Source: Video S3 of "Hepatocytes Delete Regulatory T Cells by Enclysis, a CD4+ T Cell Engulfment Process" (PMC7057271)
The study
The authors co-culture human lymphocytes with primary human hepatocytes or liver cancer cell lines and use microscopy to study how the two cell types interact, and what each contributes.

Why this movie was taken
It is part of a set of time-lapse confocal recordings of live CD4+ T cells with hepatoma cells, made to look at the hepatoma cell membrane during contact. Single panel, a 3-D rendering made in IMARIS 8, seen obliquely. Green is the hepatoma cells (probably Huh-7; label probably the cytoplasmic dye CellTracker Green CMFDA). Blue is the T cells (probably CellTracker Violet BMQC; primary or Jurkat T cells not stated). No inhibitor is mentioned. The printed clock runs from 0 to about 1 h 57 min (small digits, hard to read). Scale bar appears to read 7 µm.

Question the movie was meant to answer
What happens to the hepatoma cell surface and to the T cells where they meet, and how do their positions change over time?

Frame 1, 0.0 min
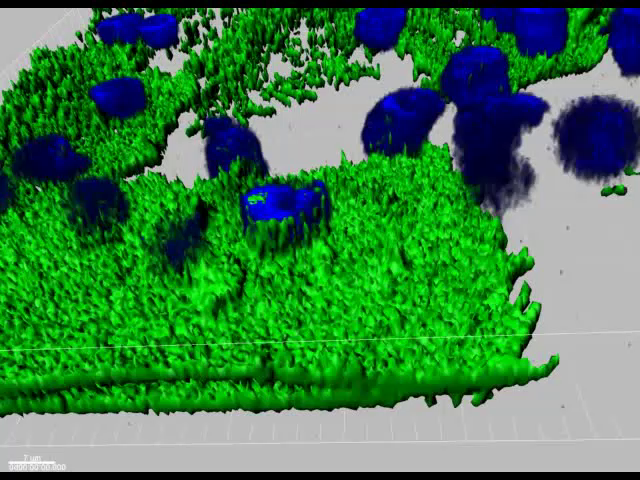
Hepatoma cells, the liver's epithelial lineage in cancerous form, are sharing a dish with CD4+ T cells, and the movie asks what each partner's surface does where they touch. In the liver, lymphocytes leaving the sinusoids can press directly against hepatocytes. ICAM-1 supports early T cell adhesion to hepatocytes (PMC7247839), and actin beneath both membranes can reshape the contact. The T cell may then crawl on or leave, squeeze between or beneath cells, invade the neighbour, or be enclosed by it.

At this starting point the T cells already occupy several states. Some lie beyond the marked hepatoma cells, where companion views of the same recording show unmarked hepatoma cells filling much of the apparent gap and side area. Others rest against marked margins or on top. One T cell, in the middle of the nearest hepatoma sheet (probably one spread cell), is further along: hepatoma material rises around its sides in a ragged collar, which suggests a cup forming or the T cell pushing in. Two dimmer T cells nearby look partly covered.

The hepatoma marker probably labels membrane (CD81-GFP in a companion movie), because in cross-section it outlines the cell around a separate interior dye. The imaged volume stops about 12 µm up and slices off the T cells' tops, so the T cell surface facing us is a cut face and cannot show whether the cup is open above. The fine spikes may be partly rendering noise. A single frame cannot say which partner is driving the contact.

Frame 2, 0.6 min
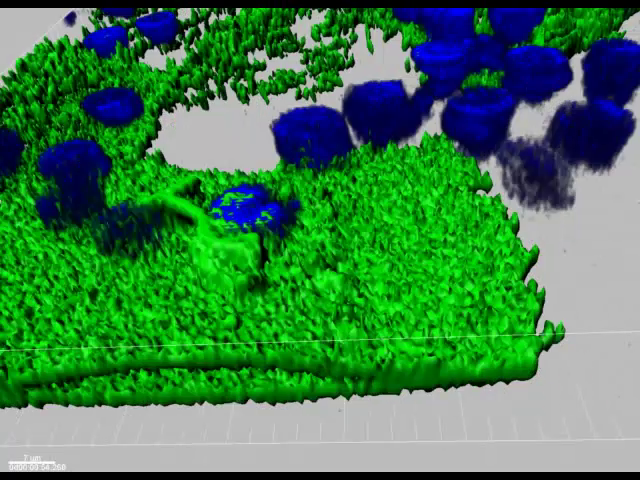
The hepatoma cell is remodelling its surface around the embedded T cell. By the movie's own clock nearly 10 minutes have passed, ample time for actin-driven reshaping. Hepatoma material has risen into a smooth, thick mound against the T cell's near side, with a branched ridge running off along the sheet. This fits a one-sided cup wall, probably raised by local actin assembly, although a T cell pushing sideways could also heap membrane up.

The T cell has not clearly sunk. In the matching cross-section the whole hepatoma sheet rose by about 1 µm within the imaged volume, so the ceiling of that volume now slices the T cell lower down. Hepatoma signal, a single small patch on the T cell's cut face before, now lies in several patches there; these may mark membrane folding in beside the T cell or overlapping signal, and they are not a lid.

The T cells nearby have rearranged, leaving part of the marker-free area empty and crowding along the sheet's far margin. That suggests active crawling on weak contacts, although individuals cannot be matched reliably across this interval. The hepatoma sheet's outline changes much less, as expected for spread, anchored epithelial cells.

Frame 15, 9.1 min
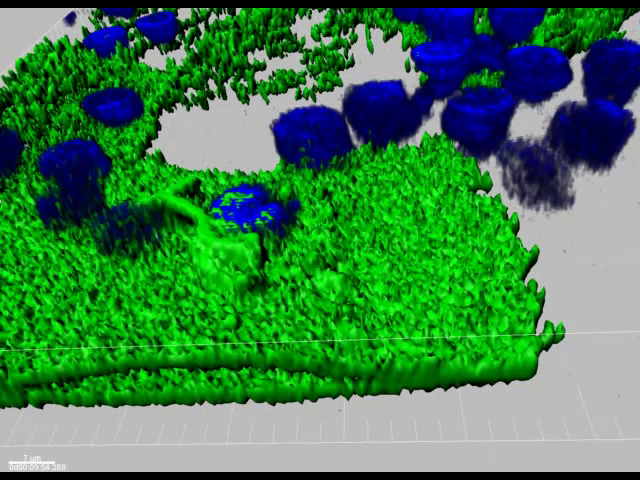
The cells have not moved on: the movie's own clock still reads about 9 min 54 s, so this is the same recorded moment held on screen. The half-covered T cell, the hepatoma mound against its near side and the branched ridge are unchanged, as are the T cells crowding the sheet's far margin. This stillness therefore cannot be taken as a stable synapse, a stalled cup or T cells that have stopped crawling.

The imaged volume ends about 12 µm up and cuts off the tops of the embedded T cell and its neighbours alike, so the flat faces say nothing about whether hepatoma membrane reaches over them. Their lower ends are more telling. In companion cross-sections of this recording, the embedded T cell's underside lies roughly 2 µm deeper than those of other T cells in the slice, in a dip of the hepatoma membrane beside a raised wall. It is thus already seated in a shallow pocket. Whether the hepatoma cell is drawing it in or the T cell is pushing its way down is not shown.

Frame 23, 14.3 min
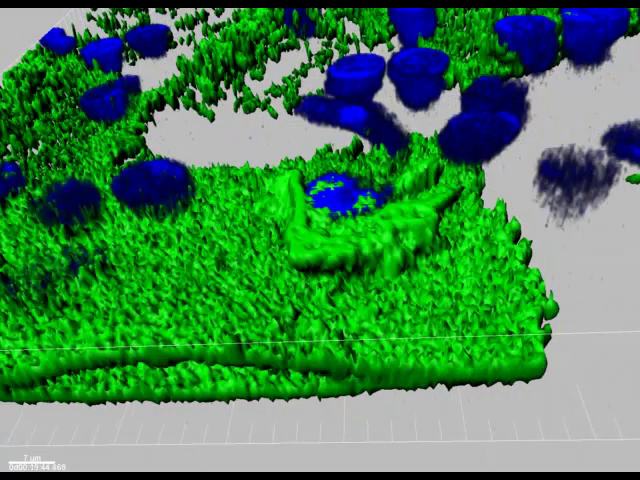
The hepatoma cell has widened its wall around the embedded T cell, and the two have shifted together along the sheet. The T cell moved roughly 8-9 µm, about its own width, in one recorded step to about 19 min 44 s, while neighbouring hepatoma cells stayed nearly in place, so drift of the whole field cannot explain it. The surface it left has flattened, and smooth ridges now flank it at its new position, so the cuff is probably disassembled behind and rebuilt around the T cell.

That turnover suggests active actin remodelling by the hepatoma cell, though a crawling T cell could also push up or drag the membrane. In cross-section the T cell sits in a dip with a wall of hepatoma membrane on either side. The patchy face between the walls is where the imaged volume ends, so the cuff has spread sideways but its upper edge is out of view.

Elsewhere, an elongated T cell now lies at the edge of the marker-free area, a shape typical of crawling, while its neighbours have regrouped, consistent with looser, shorter-lived contacts.

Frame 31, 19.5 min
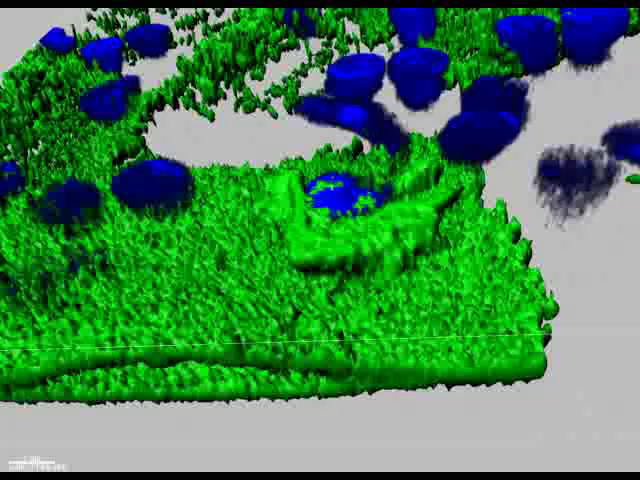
The cells show no new behaviour here. Every T cell and hepatoma ridge keeps its place and shape, so this is almost certainly the recorded moment at about 19 min 44 s held on screen (the clock is now too blurred to read). The stillness says nothing about whether the cuff is stable or the T cells have paused. The hepatoma surface looks smoother only through video compression, so microvilli have not visibly retracted.

The held view shows that the hepatoma cell's cuff is lopsided. It is thickest on the T cell's near side and runs past it as ridges toward the sheet's margin, and a dimmer part of the T cell, or a second one, lies between them. The T cell may therefore be stretched along a furrow, partly under hepatoma material. Hepatoma protrusions guiding it, or a T cell pushing membrane aside as it crawls, would both produce this shape.

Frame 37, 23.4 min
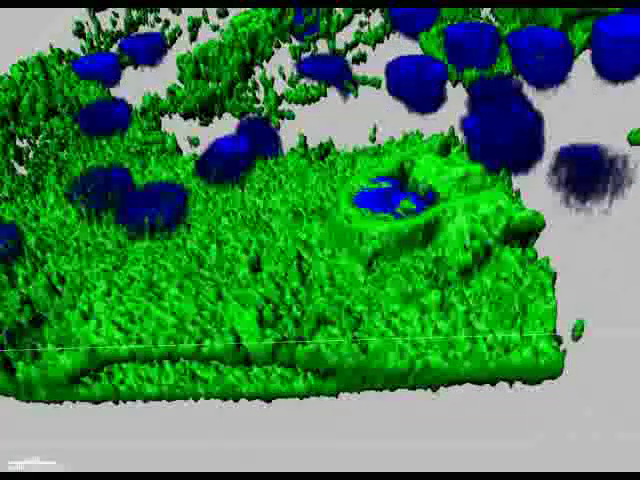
The hepatoma cell has rebuilt its cuff again, this time as a lower, more continuous rim around the T cell. The pair shifted about 3-4 µm toward the sheet's side margin, in one recorded step followed by a held view. The sheet moved 1-3 µm the same way, so drift or spreading of the sheet may explain much of this shift.

The tall near-side wall is gone, and the surface behind has recovered its rough texture, which supports local cuff turnover. Ahead, ridges fan out to a blunt bulge at the margin, which in companion views abuts an unmarked hepatoma cell. Hepatoma actin may be steering the T cell there, or the T cell may be pushing membrane ahead of it.

The T cell looks nearly flush with the rim, but both are sliced by the top of the imaged volume, so its patchy cut face leaves closure above undecided. The elongated T cell is no longer recognisable, and two touching T cells now occupy the near edge of the marker-free area, consistent with continued crawling.

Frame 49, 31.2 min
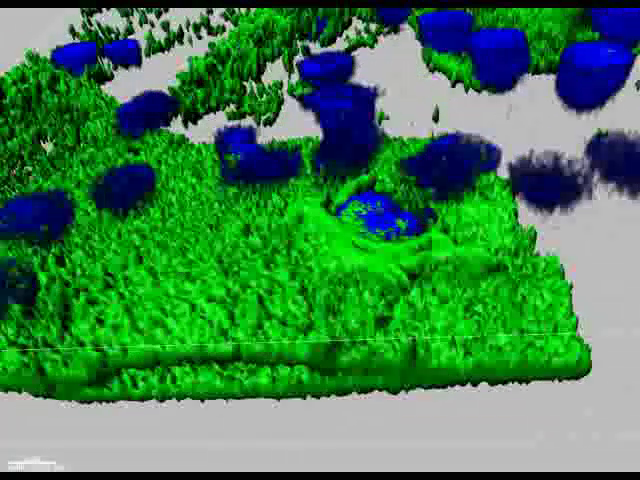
The hepatoma cell has dismantled the ridges and blunt marginal bulge ahead of the embedded T cell, leaving rough surface there. All this falls within one recorded step of about 10 minutes, to roughly 39 min. Around the T cell, the tall relief has settled into a low, smooth apron, broadest on the near side, with a thin, raised lip on the far side. Local actin turnover probably underlies this, though a T cell that stops pushing could also let the membrane relax.

The T cell has shifted only 2-3 µm, slightly back from the side margin and toward the near side, while the margin itself moved slightly outward. This weakens my earlier idea that the ridges were steering it to the margin. Its visible face is at least as wide as before, with fine hepatoma specks replacing larger patches. Because this face is where the imaged volume ends, it shows that the hepatoma walls have not converged at that height, and not whether they meet higher up.

Other T cells have regrouped: a flattened one now overlies the far margin close to the embedded cell, and several cluster beyond it, consistent with continued crawling.

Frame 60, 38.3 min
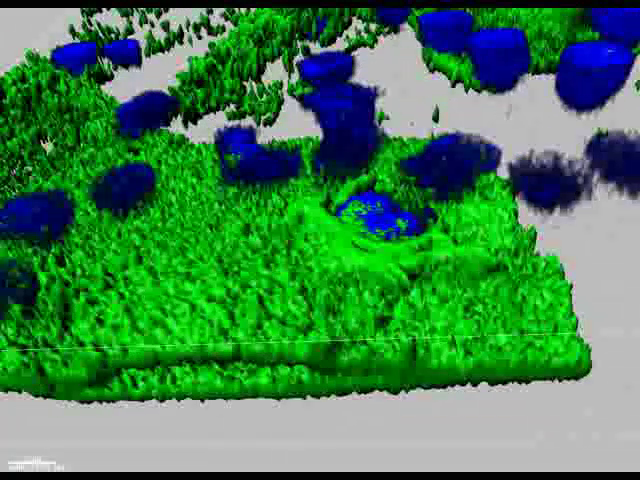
The cells did nothing new here. The embedded T cell, its low apron and every neighbouring T cell keep the same shape and place, so this is almost certainly one recorded moment held on screen, and the stillness does not show that the cuff has stabilised.

The held view does allow a comparison. Several other T cells appear to lie over the same hepatoma sheet, yet its surface beside them stays rough, with no smooth apron or raised lip. The remodelling is therefore local to the embedded T cell and not a response of the whole sheet to nearby lymphocytes. Firm adhesion, probably through receptors such as ICAM-1 linked to cortical actin, may be needed to trigger it. Alternatively, the other T cells may hover just above the sheet without touching it, or only this T cell may be pushing in. The flat, speckled face of the embedded T cell is where the imaged volume cuts it, so enclosure higher up can be neither shown nor ruled out.

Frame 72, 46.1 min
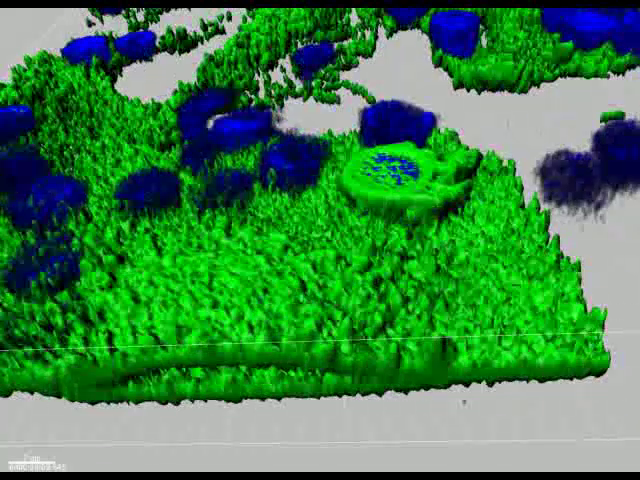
The hepatoma cell has raised a complete collar around the embedded T cell. In one recorded step, followed by a held view, the low, open-sided apron gave way to a thick, smooth ring standing well above the rough sheet. Actin-driven protrusion advancing around the T cell would explain this, as in phagocytic cups elsewhere.

The ring's flat top is where the imaged volume ends: in the matching cross-section, hepatoma walls climb on both sides of T cell signal right up to that ceiling. The T cell's visible face is now about half as wide and meshed with hepatoma signal, so the walls have drawn in at that height. The mesh itself may be overlapping signal and is not evidence of a lid.

The pair also moved about 6 µm toward the sheet's far margin, leaving rough surface behind, while short ridges reach again toward the side margin. The flattening I described earlier was therefore a passing phase, not the cuff's retreat. Neighbouring T cells regrouped without inducing similar collars, which keeps the response local.

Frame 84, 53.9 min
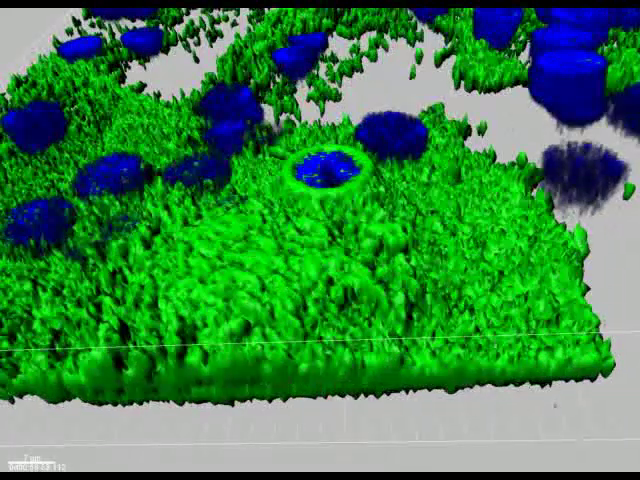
The T cell has sunk through most of the hepatoma cell's depth and now sits in a close-fitting pocket. In the matching cross-section of this recording, at about 58 min 38 s, T cell signal runs from the top of the imaged volume down to the hepatoma cell's base, which no earlier time point showed, and hepatoma membrane lines its sides and underside. Hepatoma cytoplasm stands beside it. The thin, unbroken ring seen here, almost level with the sheet, is the upper part of that pocket. Signal reaching slightly below the base is probably partly axial blur. The T cell may have been drawn in or may have pushed in.

The pair shifted about 5 µm toward the sheet's interior in a single recorded step, while the neighbouring cells barely moved. The old site is rough again and its ridges are gone, which supports local actin turnover that travels with the T cell. The mesh has given way to a broader T cell face with scattered hepatoma specks; the imaged volume cuts the pocket here, so closure above is unknown.

The surrounding sheet has become lumpier, so some remodelling may extend beyond the contact. Other T cells regrouped again without rings.

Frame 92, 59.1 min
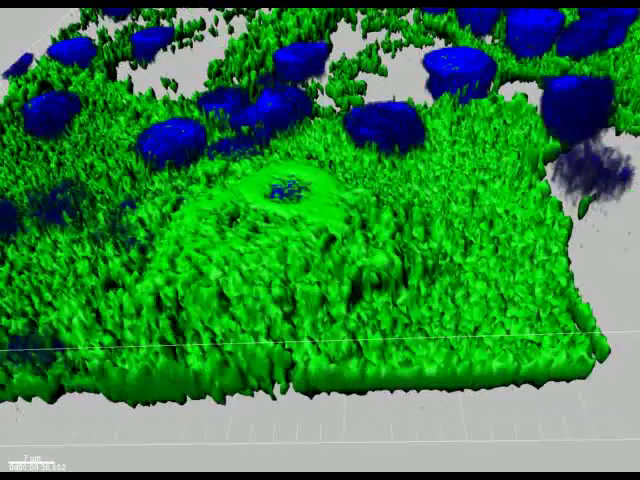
The hepatoma cell's membrane is drawing in over the T cell. In one recorded step of about 10 minutes, the thin ring became a broad, smooth collar on a low mound, and the T cell's visible face shrank to a speckled patch roughly half as wide. In the matching cross-section, at about 1 h 8 min, the T cell still spans the hepatoma cell's depth, but the membrane around it now curves inward near the top and forms an almost complete ring, with hepatoma cytoplasm bulging beside it. Actin-driven protrusion advancing inward would narrow the pocket's mouth this way; a T cell settling a little deeper would help. The top still touches the ceiling of the imaged volume, so sealing is not shown.

The pair shifted about 5 µm toward the interior and near side, while the field barely drifted. The sheet near the pocket stays lumpy, so that remodelling was not a single-step fluctuation.

Elsewhere, T cells have regrouped along the far margin without collars. Two bright T cells over the sheet are replaced by dim, partly covered signal, with another near the front edge: perhaps T cells beneath or within hepatoma material, though identities cannot be matched.

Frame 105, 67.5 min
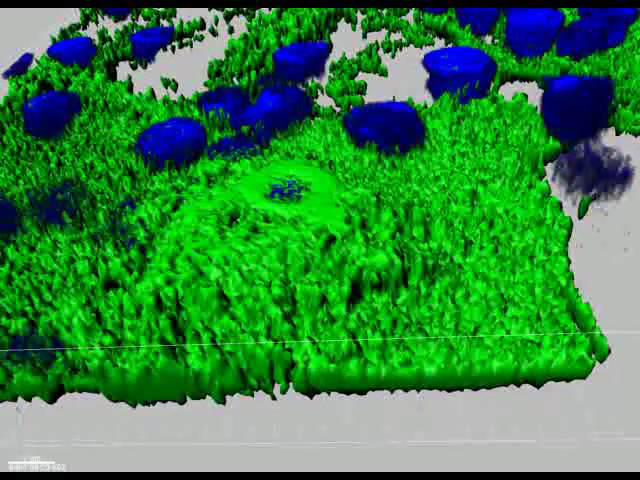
The cells did nothing new here. The collar, the speckled opening over the embedded T cell and all neighbouring T cells keep their shape and place, so this is almost certainly one recorded moment held on screen, and it cannot show whether the cup has paused or is still closing.

The held view does bear on why only one T cell gains a collar. Hepatoma spikes overlap the lower edges of the bright T cell beside the collar and of others along the far margin, so these cells probably rest among the surface projections. That weakens my earlier suggestion that they hover above the sheet without touching it, although spike-like rendering noise could mimic it. If they are in contact, touch alone is not enough to raise a collar; firmer adhesion, longer contact or a T cell already pushing in may be required. The embedded T cell's opening remains, so enclosure is still unproven.

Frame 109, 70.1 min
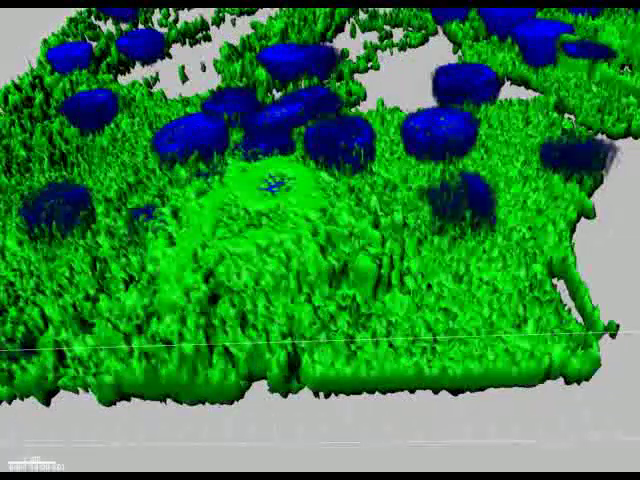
The hepatoma cell has closed slightly further over the embedded T cell: the speckled T cell face is about four-fifths of its former width, with roughly two-fifths less T cell signal showing, inside a smooth collar that remains broad. In the matching cross-section, at about 1 h 18 min, hepatoma membrane rings the T cell and narrows toward the top, while the T cell still reaches down to the hepatoma cell's base. A second consecutive narrowing makes a closing pocket more likely than a passing fluctuation, and inward, actin-driven protrusion could produce it. The T cell settling deeper would also shrink the visible face, and the pocket's tip still touches the ceiling of the imaged volume, so sealing is not established.

The pair shifted only about 1 µm, less than in any earlier step, probably because the T cell is now held within the pocket. A smooth ridge runs from the collar toward the near side, so remodelling extends beyond the rim.

Other T cells still crawl: several now crowd the collar's far side, and a half-dim one has appeared over the sheet toward its side margin, perhaps partly embedded. None has a comparable collar. At the sheet's front corner, a slit separates a thin hepatoma strand from the margin, probably from local edge retraction.

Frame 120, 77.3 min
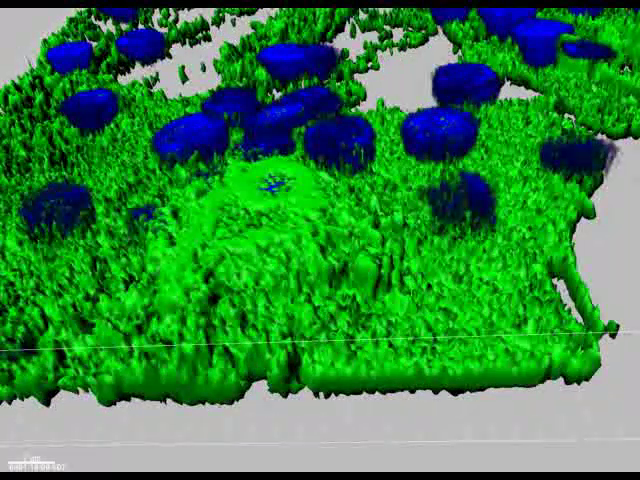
The cells did nothing new here: the collar, the speckled opening and every neighbouring T cell keep their place and shape, so this is almost certainly one recorded moment held on screen. It cannot show whether the cup has paused.

The held view does give a sense of scale. The smooth collar is somewhat wider than the T cells just behind it, while the opening is less than half a T cell wide. A normal-sized T cell could therefore fit beneath the collar, mostly covered by hepatoma material, so the shrinking opening need not mean that the T cell itself has shrunk or left. A T cell that has flattened or slipped deeper would look similar from this angle.

The half-dim T cell toward the side margin is partly masked by rough hepatoma spikes without a smooth collar. Partial cover alone is thus not evidence of a cup; that cell may simply be nestled among surface projections.

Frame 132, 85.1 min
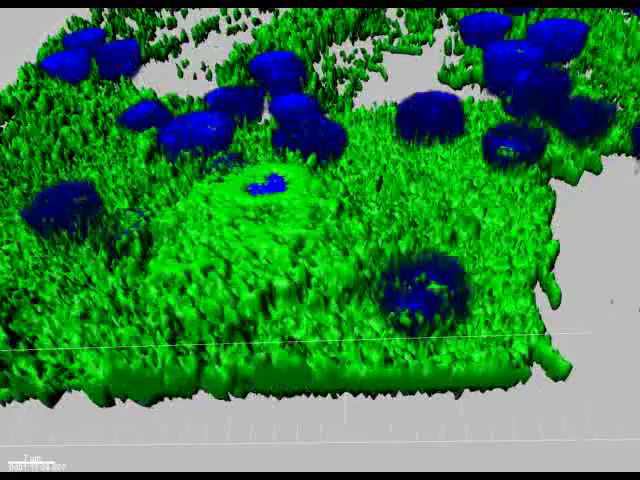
The hepatoma cell's pocket is not closing steadily. In one recorded step, followed by a held view, the T cell's face changed from scattered specks to a brighter, continuous patch covering slightly more width. The rim may have relaxed or the T cell may have pushed back up. A small lift of the mound against the ceiling of the imaged volume would look similar, since that ceiling still cuts the pocket's tip in cross-section at about 1 h 28 min. The pair moved less than 1 µm, so the T cell still looks firmly held. The collar persists, but the ridge toward the near side has smoothed away.

A T cell now sits near the sheet's front, perhaps the half-dim one after crawling about 11 µm. Hepatoma patches lie on its top and spikes overlap its base, and a T cell by the side margin carries similar patches. Neither has a smooth collar, so these may be early partial cover or overlapping signal.

The hepatoma sheet's front corner retracted a few µm from the unmarked hepatoma cell beside it; the slit and its strand are gone, leaving short stubs, probably remnants of adhesions.

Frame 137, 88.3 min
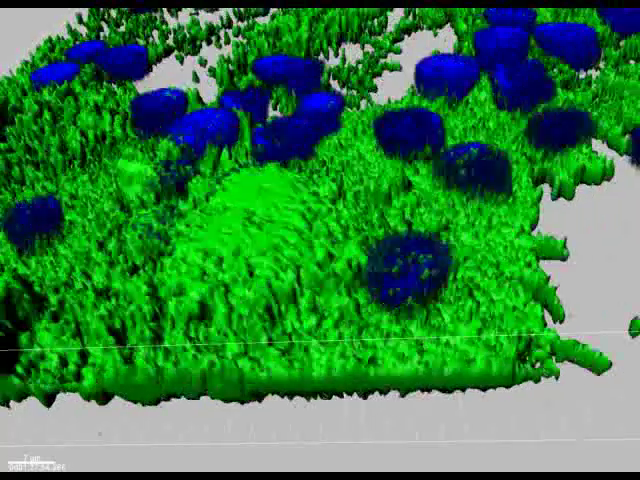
The hepatoma cell has closed over the embedded T cell. In one recorded step of about 10 minutes, the T cell's remaining visible patch disappeared and smooth hepatoma material became continuous across the mound. The matching cross-section, at about 1 h 38 min, shows why: the T cell is still there, but its bright signal now ends short of the top of the imaged volume, with hepatoma signal above it, so the cover is no longer an effect of where the volume ends. Actin-driven rims meeting and perhaps fusing could produce this, as in engulfment elsewhere; the T cell settling deeper could contribute. The last widening was therefore brief.

The T cell has not slipped out among those crowding the mound's far side. A companion top view shows only a spot of it still exposed, about 1-2 µm wide, so a narrow mouth may remain. Light microscopy cannot show whether the membrane has sealed, and nothing here reports whether the T cell is alive.

The T cell near the front moved about 3 µm inward and lost its larger hepatoma patches, weakening my suggestion of early cover there. A small smooth hepatoma patch has appeared beside a dim T cell toward the opposite side, perhaps another local response. Fingerlike hepatoma projections now reach farther over the unmarked neighbour at the side margin.

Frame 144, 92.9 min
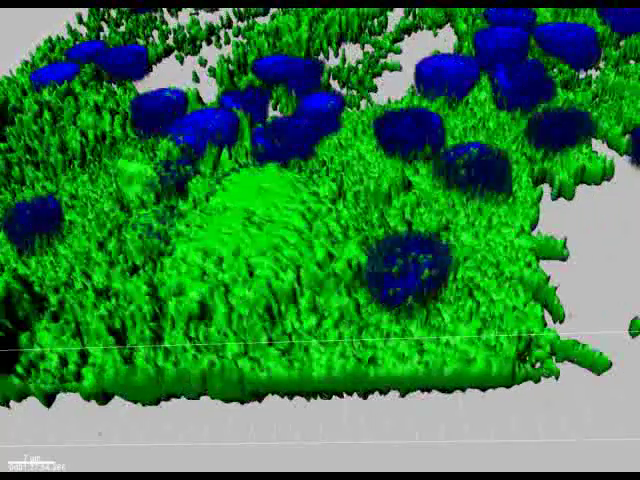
The cells did nothing new here: the smooth mound, every T cell and the hepatoma sheet's margins keep their shape and place, and the printed clock has not visibly advanced. This is almost certainly one recorded moment held on screen, so it cannot show whether the cover over the embedded T cell is lasting.

The held view shows that the hepatoma mound is about one and a half times as wide as a typical T cell here, which is 7-8 µm across, so it can hold a whole T cell. Its smooth top grades into the rough sheet without a visible rim or opening, as expected if the pocket has closed or nearly closed. The surface rendering hides whatever lies beneath, but the cross-section of the same moment places bright T cell signal directly under the mound, with hepatoma membrane around and above it. The dim, speckled T cell signal beside the mound is therefore a separate, partly covered T cell and not the embedded one sliding sideways.

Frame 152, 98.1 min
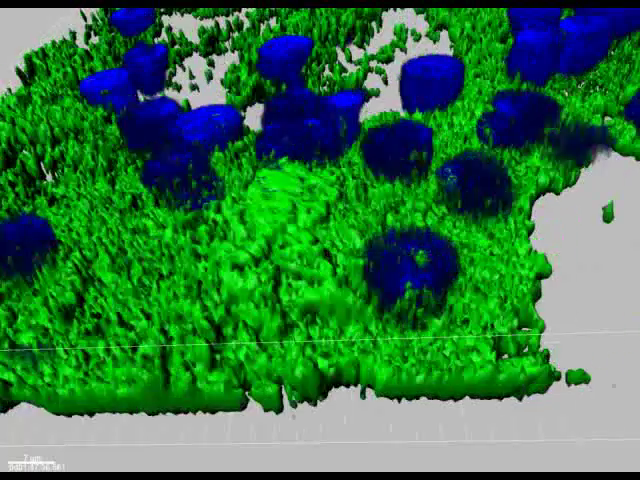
The hepatoma cell keeps the T cell inside while the smooth patch over it shrinks. In one recorded step of about 10 minutes, the smooth area lost at least a third and now lies against the T cells at its far side, while the near slope turned rough. The matching cross-section, at about 1 h 47 min, shows a rounded T cell filling most of the hepatoma cell's depth, ringed by hepatoma membrane on its sides, underside and top. The whole sheet settled by almost 1 µm within the imaged volume, which brings the cover fully into view and may account for part of the mound's apparent subsidence; the T cell settling or the cortex relaxing may account for the rest. Roughening of the slope is thus not a sign that this site was vacated.

A dark T cell now stands out beside the mound, where only speckled signal showed before. It is a separate cell, probably a partly covered neighbour surfacing or a newcomer. The small smooth patch there has gone, so it was transient.

The front T cell stayed almost in place and regained a hepatoma patch on its top, without a collar. The hepatoma sheet withdrew most of its side projections, leaving stubs and isolated fragments, probably through contractile retraction.

